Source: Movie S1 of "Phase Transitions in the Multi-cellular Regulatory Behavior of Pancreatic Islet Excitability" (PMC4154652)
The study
The authors isolate islets of Langerhans from mice, vary how many β-cells are electrically inexcitable by inducing a mutant, ATP-insensitive KATP channel subunit (Kir6.2[ΔN30,K185Q], co-expressed with GFP), and compare calcium activity across the islet with network models.

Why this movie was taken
It is the control, an islet without the mutant channel or GFP, for comparison with islets carrying increasing fractions of mutant cells. The isolated islet is loaded with the calcium dye FuraRed (grey; it gets dimmer when intracellular free calcium rises) and held in a microfluidic device at 37°C. The experiment this belongs to was done at 20 mM glucose, with recording begun 10 min after the glucose change. Single panel, spinning-disk confocal, 40× objective. The methods give 1 frame per second; the movie plays at ×20 speed. No clock or scale bar is visible in the frames supplied.

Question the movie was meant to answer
What does calcium do over time in the cells of a control islet, and how does it compare between cells and regions?

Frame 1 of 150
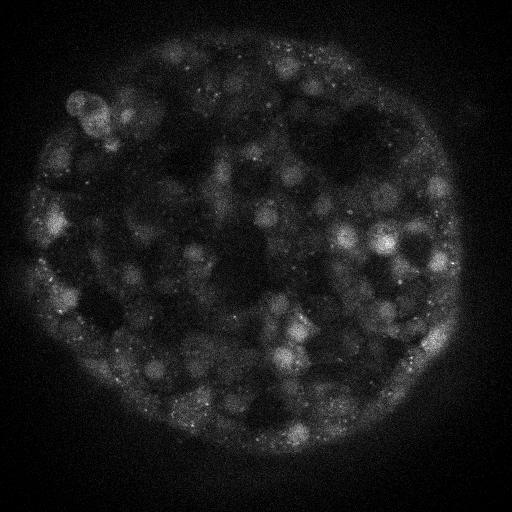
This is an intact mouse islet, a near-spherical cluster made up mostly of insulin-secreting β-cells, with α- and δ-cells that in mice lie mainly toward the rim. β-cells take up and metabolise glucose, and the rising ATP/ADP ratio closes their KATP channels. The membrane then depolarises, voltage-gated calcium channels open, and the calcium that enters triggers insulin exocytosis. Connexin36 gap junctions pass current between neighbours, so in other work β-cells in high glucose fire bursts nearly together, and calcium rises and falls as waves. This control has normal KATP channels, so it tests how the fully excitable network behaves at 20 mM glucose, a strongly stimulating level.

The islet is compact, with a continuous, smooth border; a small group of rounded bodies protruding from one edge is probably damaged or loosely attached cells. FuraRed fills cells very unevenly: some round, nucleus-sized regions are strong, while neighbouring cells are almost dark. Fine puncta near the rim are probably dye trapped in organelles. These contrasts mostly reflect loading and depth of focus, so a dim cell is not necessarily a high-calcium cell. After at least 10 min in glucose, the β-cells should already be active, but one frame cannot show their phase; each cell's later dimming and recovery will.

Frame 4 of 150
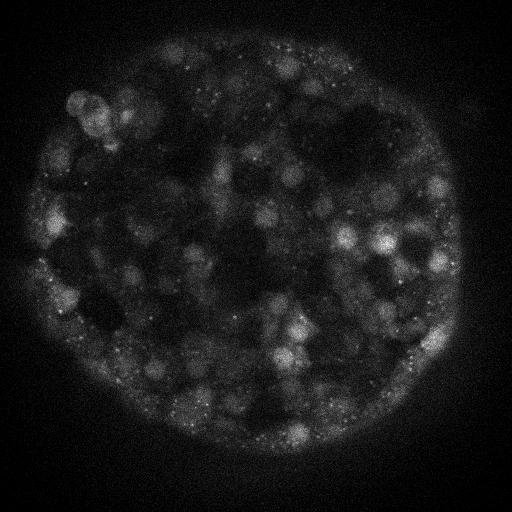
The β-cells show no clear calcium upstroke over these roughly three seconds (at one frame per second). The brightest FuraRed-filled cells keep nearly the same signal, and no group dims and recovers or passes a change on to its neighbours. The diffuse cytoplasmic signal may be slightly weaker across parts of the interior by the end, but this is close to the frame-to-frame flicker, and slight bleaching or a focus shift could do the same, so it does not count as a calcium rise.

This pause does not mean the islet is silent. In other work, coupled mouse β-cells in high glucose oscillate with periods of tens of seconds to minutes, and each coordinated rise takes only a few seconds. These cells are probably between rapid transitions, either resting between bursts or holding a calcium plateau. Absolute brightness cannot separate those two states, because dye loading differs from cell to cell.

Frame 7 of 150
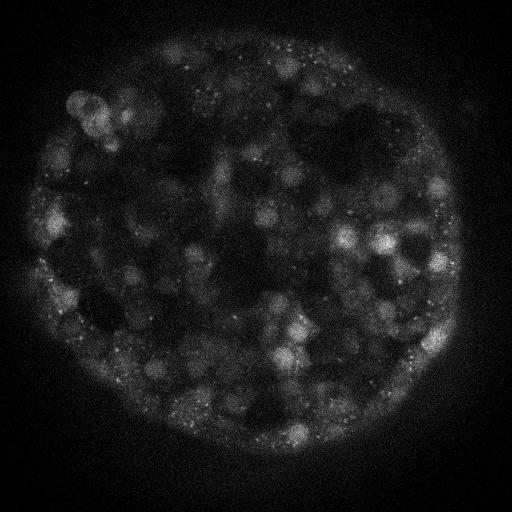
The β-cells still show no calcium transition: no cell or group dims and recovers beyond the frame-to-frame flicker, and no front crosses the islet. In the cluster of strongly loaded cells inside one flank, the cytoplasm around the brightest nucleus and in the wedge-shaped cell beside it looks marginally stronger. For FuraRed that would be the direction of falling calcium, but the change is too small to separate from noise or a slight focus shift.

The quiet stretch now lasts about six seconds. That argues against large, rapid spikes in the well-loaded cells during this window, but not against slower bursting. Any calcium-driven membrane activity here is either at a steady level or too small for this dye to show by eye. The lack of change in any one region says little yet about coupling, because both resting and steadily active cells would look constant; the next clear transition would test whether neighbours move together.

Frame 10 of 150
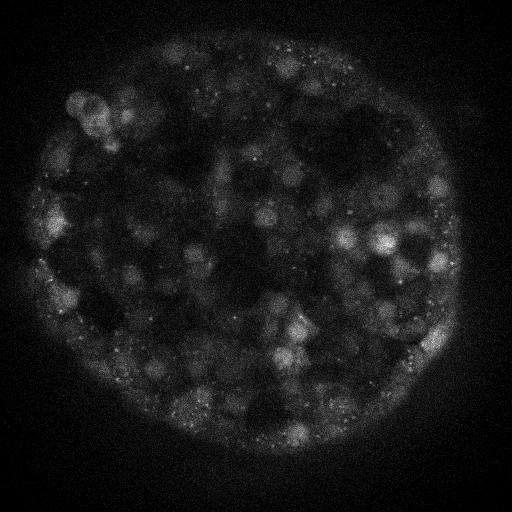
The β-cells fire a coordinated calcium rise, the first clear transition in the recording. FuraRed falls by about 7-11% within two to three seconds in the paired deep cells, the elongated rim cell and the flank neighbours of the brightest nucleus, and dims across most of the islet. The brightest nucleus itself and the protruding bodies do not change, so this is neither a lamp flicker nor bleaching, and the fall is too quick and too widely shared for a slow focus drift.

The tissue nearer the protruding bodies dims about a second before the far flank, so the rise probably crosses the islet as a wave. At 20 mM glucose most KATP channels should be closed. A burst beginning in one region would push current through gap junctions into its neighbours, bring them to threshold and open their voltage-gated calcium channels in turn. In tissue slices, depolarisation leads the calcium rise in each β-cell by about 0.17 s (PMC3855743), so a calcium front of this kind would follow a wave of membrane potential. Only one front has been seen, so its direction needs confirming.

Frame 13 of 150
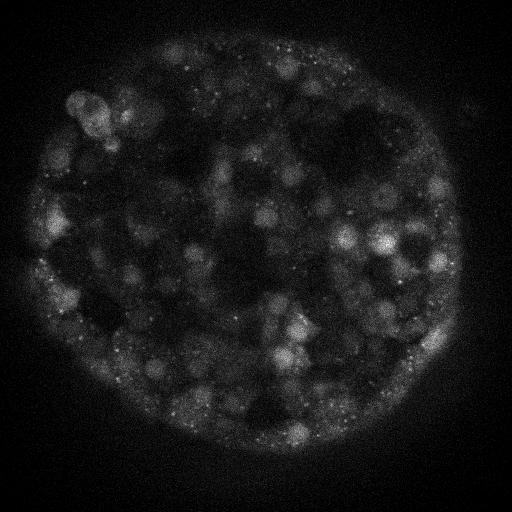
The β-cells hold high calcium after the burst and begin to clear it, not all at the same time. FuraRed stays low in the flank cells beside the brightest nucleus and in the rim cells next to them, and the elongated rim cell even dims a little further. Meanwhile the lower of the paired deep cells and an interior cell nearer the protruding bodies already regain signal, so calcium is falling there first. The side that fired earlier is therefore probably also recovering earlier.

Recovery is slower than the rise: the upstroke took two to three seconds, and three seconds later only part of the signal is back. That asymmetry suits calcium dynamics, because entry is fast once voltage-gated channels open, while pumps and exchangers must then remove a burst-sized load. The brightest nucleus stays steady while cells beside it are still dim, so that cell probably does not share the rise. It could be damaged or a non-β-cell, or its dye may not report calcium.

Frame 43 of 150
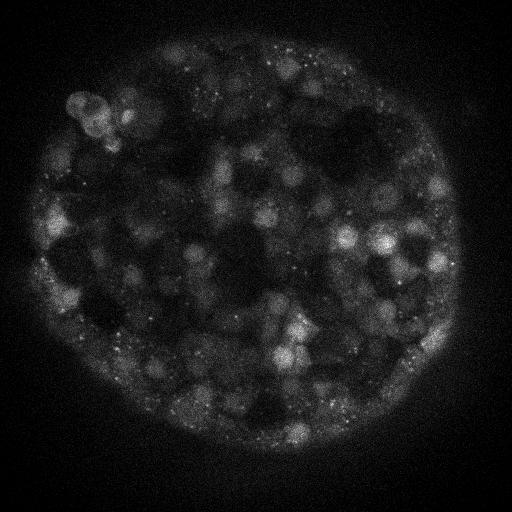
The β-cells are oscillating together. After recovering from the first rise, the islet completes two more calcium cycles: FuraRed is high near frame 20, lowest near 23, high near 31, lowest near 36, and high again by 43, a period of about 12.5 s. The average signal across the islet falls by 6-8% in each cycle, the flank cells by about 10-14%, and an interior cell between the protruding bodies and the centre by up to a quarter. The brightest nucleus and the protruding bodies stay almost level.

Each rise takes about three seconds and each recovery about eight, as expected for a burst of calcium entry followed by repolarisation and slower clearance. The side bearing the protruding bodies leads again, and the far flank follows just over a second later. This repeated order means the rhythm travels as a wave, presumably carried by gap-junction current. Fast oscillations of two to seven per minute are a recognised response of mouse islets to high glucose (PMC3554663), and this islet runs at about five.

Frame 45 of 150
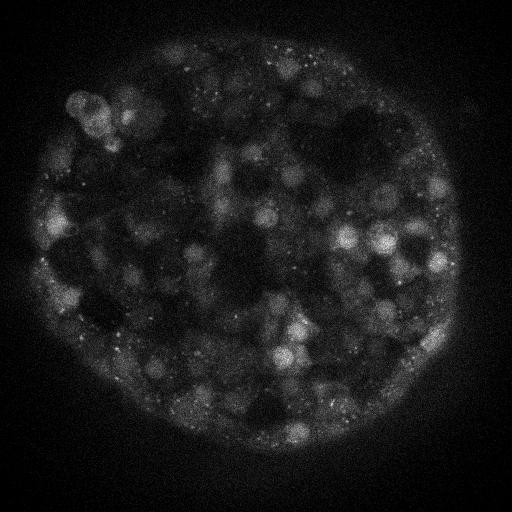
The β-cells end this two-second interval at about the calcium level they started with, so there is no clear new rise or fall. In between, FuraRed dims by about 40% for a single frame and is back a second later, but this is not a calcium spike. Cells throughout the islet, the organelle-like puncta, the protruding bodies and even the haze outside the islet all darken together, which points to a brief drop in illumination or detection.

The time course fits that reading too. Calcium entry can be fast once voltage-gated channels open, but pumps and exchangers usually need several seconds to clear a burst-sized load. A calcium rise should also spare dye trapped in organelles or in dead cells.

The earlier calcium rises looked quite different. They were several times smaller, lasted many seconds, spared the brightest nucleus and the protruding bodies, and reached one side of the islet before the other. This flicker hits every region in the same frame, so it is no part of the rhythm. The cells are now at the low-calcium point of their cycle, when the next burst is due.

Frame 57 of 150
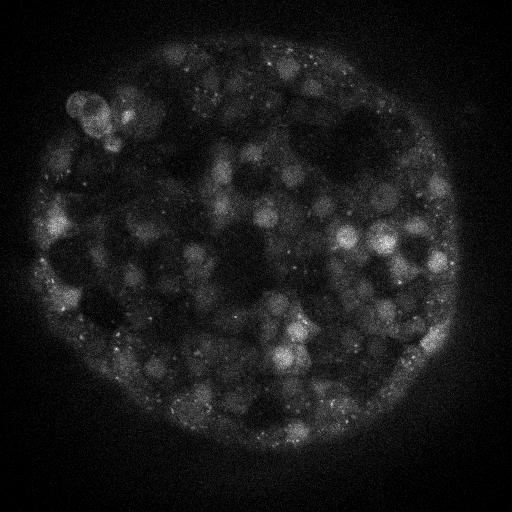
The β-cells complete one full calcium cycle in these twelve seconds. FuraRed begins high, falls to its lowest point about three seconds in, and is back at its starting level by the end. The fall is about 12-15% in the flank cells and the lower of the paired deep cells, 9% in the elongated rim cell and nearly a quarter in the interior cell nearer the protruding bodies. The brightest nucleus does not take part.

The front again starts on the side of the protruding bodies and reaches the far flank just over a second later. Calcium climbs within about two seconds in each place, whereas clearing it fills most of the rest of the cycle, so the cells spend little time at rest before firing again.

The same order in each cycle suggests that cells on the leading side reach burst threshold first and drag their coupled neighbours along. They may metabolise glucose faster or carry less KATP current, but nothing in the movie reports either.

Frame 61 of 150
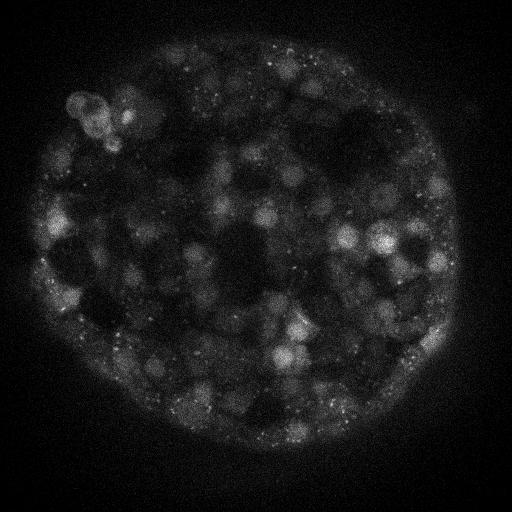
The β-cells fire the next shared calcium rise. FuraRed drops over about three seconds and begins to recover in the last one. The strongly loaded flank neighbours of the brightest nucleus and the lower of the paired deep cells lose 10-13%, the upper deep cell about 7%, and the interior cell nearer the protruding bodies almost 30%. That side leads, and the far flank follows about a second later.

The cells that do not respond make the calcium reading firm. The brightest nucleus, the protruding bodies and the organelle-like puncta hold their level, as dye outside active cytosol should, and a lamp change would have dimmed them too. A focus shift would not sweep across the islet in the same order each time.

This rise comes about twelve seconds after the last. Depolarised β-cells are admitting calcium through voltage-gated channels in turn, with gap junctions the likely link between neighbours.

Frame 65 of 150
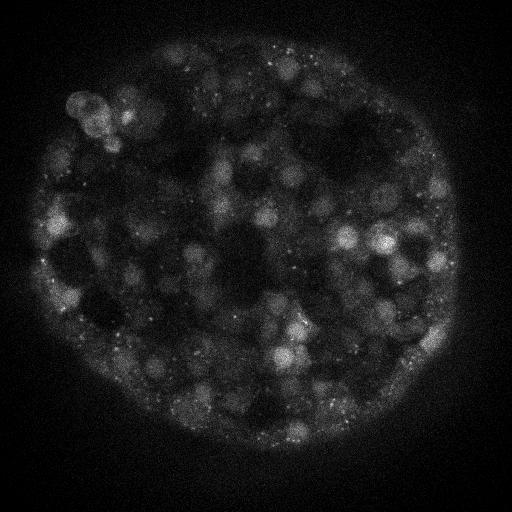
The β-cells are clearing calcium after the burst. FuraRed climbs steadily over these four seconds in the flank cells, the adjoining rim cell, the elongated rim cell and the paired deep cells, by about 5-8%, and by about a fifth in the interior cell nearer the protruding bodies, which had swung furthest. The islet as a whole regains roughly two thirds of what it lost.

The gradual, shared return rules out a plateau and completes the test of the preceding rise, because a lasting focus shift would not reverse in the same cells. In other work calcium entry stops when the burst ends and the membrane repolarises, and cytosolic calcium then falls as pumps return it to the endoplasmic reticulum and across the plasma membrane. Recovery is several times slower than the upstroke, so clearance, possibly slowed by calcium leaking back from stores, takes up most of each cycle.

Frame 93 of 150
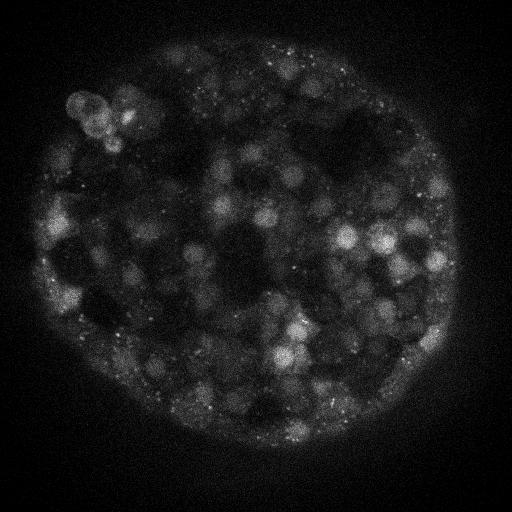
The β-cells run through two more full calcium cycles and are caught entering a third. FuraRed peaks near frame 69, is lowest near 72, peaks near 80, is lowest near 84 and peaks again near 91, so the cycles now come just under twelve seconds apart. Flank cells lose about 12-13% with each rise, while the brightest nucleus still stays level.

The last frame shows the wave part-way across. The interior cell on the side of the protruding bodies has already dimmed sharply, so its calcium is up, while the flank cells and the lower rim still hold nearly full signal. Neighbouring regions therefore differ for a moment because the front has reached one and not the other; they are not out of step.

The front starts from the same side each time and takes one to two seconds to reach the far flank. Such regularity suggests that one region keeps reaching threshold first and recruits the rest through gap junctions. The timing does not depend on loading, because dim and strongly filled cells join the same sequence.

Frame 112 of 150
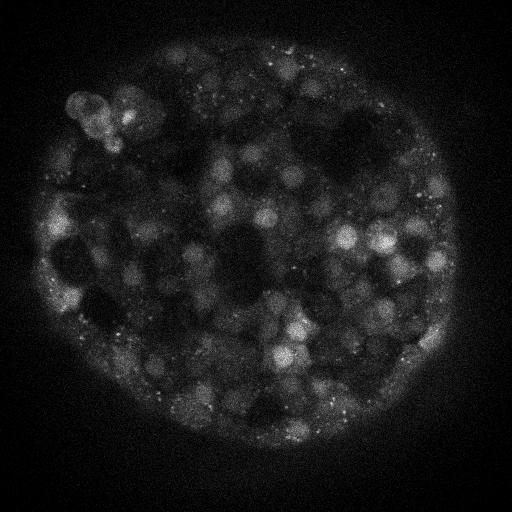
The β-cells complete two more shared calcium rises. The front that was part-way across finishes its passage, and FuraRed is lowest near frame 95; it recovers by about 102, falls again to a low near 106, and is close to full recovery at the end. The spacing is about 11.5 s, slightly shorter than the 12.5 s of the first cycles.

The flank cells lose about 13-14% in each rise, the paired deep cells roughly 5-15%, and the interior cell on the leading side about 30%. The brightest nucleus and the protruding bodies again stay out of it. The leading side dims about a second or more before the far flank, as before.

The slight quickening could mean the cells clear calcium or recover excitability a little sooner between bursts, but the movie does not show which. Neither the size of the rises nor their order falls off, so the network shows no run-down.

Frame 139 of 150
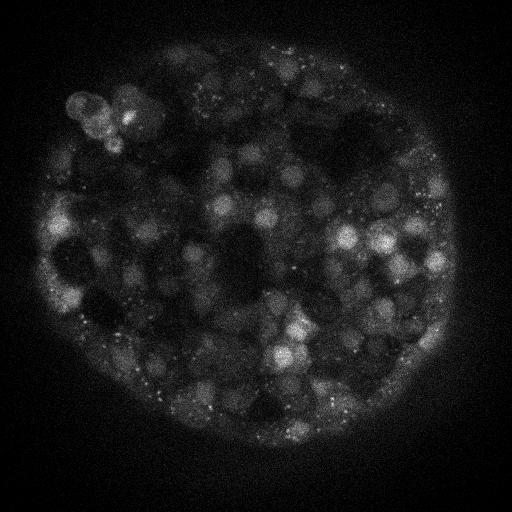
The β-cells keep the same rhythm through two further complete cycles. FuraRed peaks near frame 114, is lowest near 118, peaks near 125, is lowest near 130 and peaks again near 137. The swings are as large as before, so neither the bursts nor their coupling is running down. The period is about 11.5 s.

The final frame again catches a front in transit: the interior cell on the side of the protruding bodies has already dimmed, while the flank cells still hold full signal and their calcium is still low. Both earlier fronts also crossed in this direction within about one to two seconds.

Separate from the rhythm, the elongated rim cell slowly loses signal while the lower deep cell gains a little, and several interior nuclei stand out more. Opposite slow trends in different cells, without a matching change in the cycle, fit a small focus drift better than a lasting change in calcium.

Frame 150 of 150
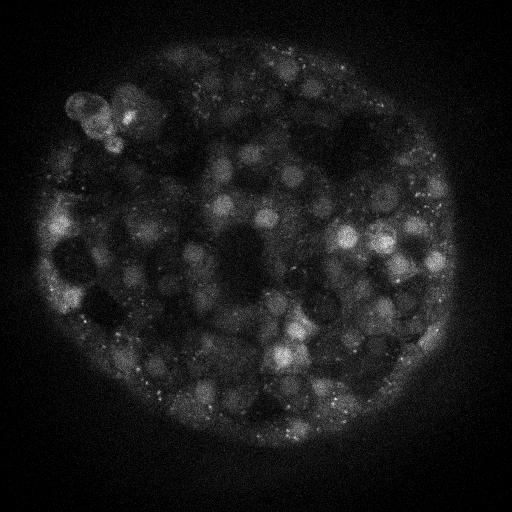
The β-cells end the recording still oscillating. The front under way at the start reaches the far flank within a second or so, and FuraRed is lowest near frame 141. It recovers over the next seven to eight seconds to a peak near 148-149, and the slight fall in the last frame is probably the next rise beginning on the leading side.

This is the twelfth shared rise in two and a half minutes, and it resembles the first: a fast upstroke that starts on the side of the protruding bodies, a slower recovery, and no part played by the brightest nucleus. With working KATP channels at 20 mM glucose, the β-cells are behaving as one excitable network. Most regions fire on every cycle, and neighbours are delayed only by the time the front needs to pass.

The constant differences in brightness between cells reflect dye loading and focus; the rhythm is what reports calcium.

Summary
Β-cells turn glucose metabolism into KATP channel closure, depolarisation and calcium entry, while Cx36 gap junctions share current between neighbours. In this control islet at 20 mM glucose they oscillate together: calcium rises twelve times in 150 s, with FuraRed lowest near frames 10, 23, 36, 48, 60, 72, 84, 95, 106, 118, 130 and 141. Each upstroke takes two to three seconds and recovery about eight, which fits a burst of calcium entry followed by repolarisation and slower clearance. Each rise crosses the islet as a wave, starting on the side of the protruding bodies and reaching the opposite flank about 1.2 s later.

The dark frame 44 is flicker: everything dims at once, including the haze outside. The elongated rim cell's slow fade is probably focus drift, because deep cells brighten over the same time and the visible section shrinks.

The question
Yes, for this islet. Calcium oscillates with a mean period of 11.8 s, and almost every region shows that period except the protruding bodies, although out-of-focus light could lend the rhythm to some dim areas. Cells differ in amplitude and timing, not in frequency. FuraRed falls about 4% in the leading quarter of the islet and 9% in the far quarter; one interior cell swings by up to 30%. The front travels the same way in every cycle. If the islet is 100-200 µm wide (a guess, there is no scale bar), it moves at very roughly 60-120 µm/s, near the 80-92 µm/s reported in slices (PMC3554663). This is the coordinated behaviour expected of fully excitable, coupled β-cells. One frame per second is only just fast enough to see the wave. Fixed brightness differences do not rank the cells' calcium.

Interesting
1. The rhythm is fast and quickens slightly, from about 12.5 s between rises to about 11.4 s. Quick feedback, such as calcium-activated potassium current or store refilling, could set it, with slow metabolic cycling less likely. The period is certain, the mechanism a guess. Recording membrane potential with calcium while blocking SERCA or potassium currents would test it.

2. The wave keeps one direction for twelve cycles. In slow-oscillating islets, leading cells lie at the periphery and the wave axis often rotates (PMC11820133). A local group with higher glucokinase activity or lower KATP current could lead here, but nothing in the movie reports either. Longer volume imaging, then silencing the leading side, would show whether it is a true pacemaker.

3. The cell with the brightest nucleus never joins in, though its flank neighbours swing by more than 10%. It is not saturated, so it may be damaged, an uncoupled non-β-cell, or filled with unresponsive dye. The silence is clear, its cause unknown. Cell-type staining, a viability dye and a potassium challenge would distinguish these.

